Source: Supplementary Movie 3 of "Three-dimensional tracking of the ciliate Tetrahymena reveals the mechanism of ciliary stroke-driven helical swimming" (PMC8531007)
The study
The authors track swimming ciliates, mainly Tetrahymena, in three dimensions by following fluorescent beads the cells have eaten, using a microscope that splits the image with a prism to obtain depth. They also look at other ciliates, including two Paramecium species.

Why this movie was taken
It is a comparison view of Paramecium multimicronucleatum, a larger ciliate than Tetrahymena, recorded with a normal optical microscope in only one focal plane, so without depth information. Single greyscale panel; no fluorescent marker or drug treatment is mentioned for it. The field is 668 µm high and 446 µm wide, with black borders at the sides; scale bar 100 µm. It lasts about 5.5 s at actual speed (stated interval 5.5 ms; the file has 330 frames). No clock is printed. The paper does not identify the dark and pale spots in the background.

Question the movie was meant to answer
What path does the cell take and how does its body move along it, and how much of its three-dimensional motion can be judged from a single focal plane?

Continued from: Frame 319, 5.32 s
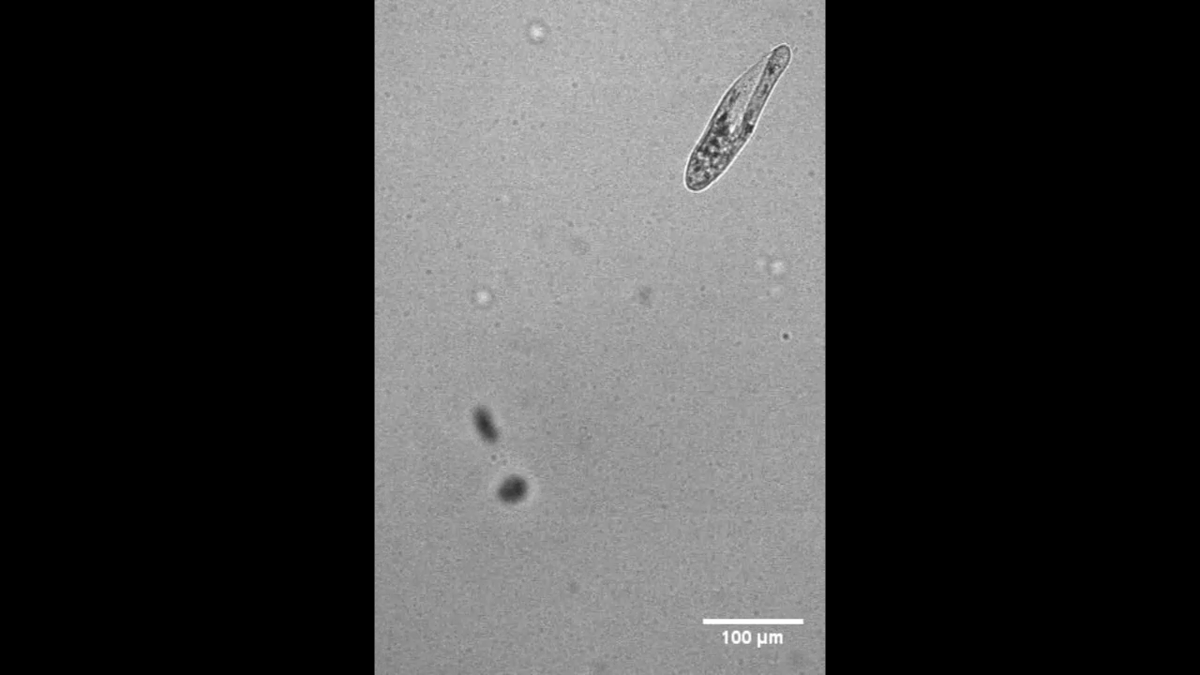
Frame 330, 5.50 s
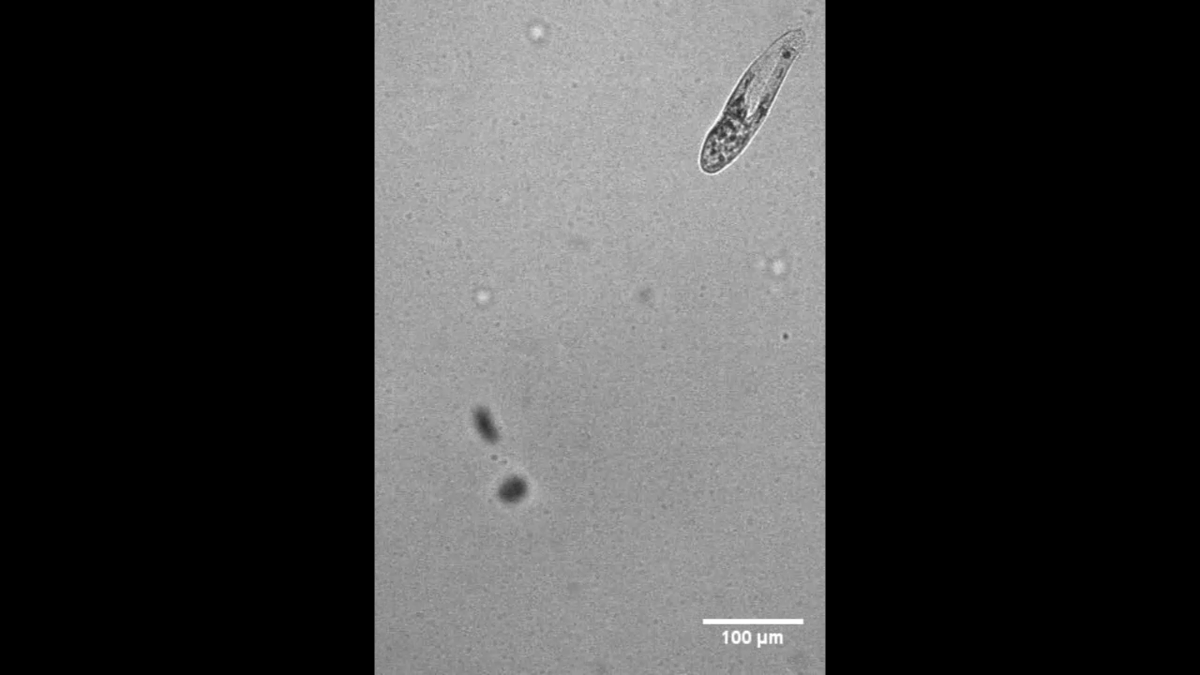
The *Paramecium* ends the movie still swimming forward, probably on the same rearward ciliary beat: both ends advance about 23 µm in 0.18 s, near 130 µm/s, without a pause or backing.

The roll fills out the neck-like anterior, and the pale wedge opens into a distinct V-shaped pocket in front of the granule-packed rear, probably the oral groove narrowing toward the buccal cavity. The same view, with inclusions in the same places, appeared near 0.65-0.7 s, so one full roll takes about 4.7-4.8 s; the pocket at 3.16 s was the opposite face, half a turn away. The tip's rim loses its bright border while the posterior keeps it, just as it did near 0.6 s. The head is therefore probably crossing the focal plane again in its original direction, so depth repeats with about the same period as roll. The faint tip makes any further yaw uncertain.

Overall, the cell covers about 590 µm along a nearly straight projected path at an average of about 108 µm/s. Roll, yaw and the head-first crossings of focus all fit about one turn of a shallow helix, but a single plane without calibrated depth does not establish its depth, true speed or handedness.

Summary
*Paramecium* swims by beating cortical cilia. In the genus, oblique power strokes produce thrust and roll, and an asymmetric body bends the path into a helix. This cell swam forward, slender end first, from 0 to 5.5 s without pausing or reversing, so it showed no avoidance reaction. It covered about 580-590 µm at an average of roughly 108 µm/s. Speed was highest near 0.6-0.8, 3.1 and 5.4 s (about 130-140 µm/s) and lowest near 2.1 and 4.6 s (about 75-95 µm/s). Changing profiles at nearly constant length, about 170 µm, indicate a stiff body rolling.

Views from 0.0-0.7 s recur on the same flank at 4.6-5.5 s, and intermediate outlines at 2.0-2.9 s are mirrored at 4.2-5.1 s. The interval of 2.2-2.3 s is therefore half a turn, and one full roll takes about 4.7 s, or roughly 500 µm of path. The body axis swung about 9-10° one way between about 1.5 and 3.9 s, then about 8° back.

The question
The movie answers this partly. It clearly shows steady forward swimming and rolling. The projected path is a shallow S: mid-body lies about 15-20 µm to one side of the start-to-end line near 1.5-1.7 s, crosses it at about 3.1 s, and lies about 16-20 µm to the other side near 4.3-4.5 s.

Depth can be judged in timing but not in size. The cell's edge contrast reverses from head to tail at about 0.5-1.5 s, reverses back head first at about 3.1-3.8 s, and starts again at the tip near 5.4 s, while fixed spots stay unchanged. The cell therefore probably passes through the focal plane twice in opposite directions and begins a third crossing, with a period near 4.9 s, close to its roll. Together with the sideways S this argues against a purely in-plane wiggle and supports about one turn of a shallow helix, perhaps a flattened one. One turn cannot fix its shape. Handedness, depth amplitude, pitch angle and true speed remain hidden, because neither the sign nor the size of the depth change is calibrated.

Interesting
1. Speed rises and falls about twice per full roll. It peaks around the times when the head crosses focus, when depth travel should be fast, and dips when the cell is probably farthest to either side. Projection of hidden depth motion would tend to do the opposite, so real speed probably changes. Nearby surfaces above and below could slow the cell, or thrust could depend on which face points toward them. Confidence is good for the fluctuation, low for its cause. Tracking depth and ciliary beating at different distances from the coverslip would test this.

2. The cell swims far more slowly than reported elsewhere: about 2.4 mm/s for this species [PMC4541324], and about 0.5 mm/s with one turn per second in another *Paramecium* study [PMC9946239]. Compared with the latter, both advance and roll are about five times slower, so the distance per turn is similar. This suggests a generally weaker beat or more viscous medium rather than a changed stroke direction. Speed assumes the stated playback rate; its cause is unknown. Comparing many cells in deep and shallow chambers, with measured viscosity and beat frequency, would help.

3. A vesicle, apparently the same one, recurs about 73 µm behind the tip without visible discharge. It looks bright or dark according to which side of focus the cell lies on. It could be a contractile vacuole between expulsions or a food vacuole. I am fairly confident that it is carried with the body, but not of its identity. Longer recordings with osmotic shifts, or feeding labelled particles, would distinguish them.

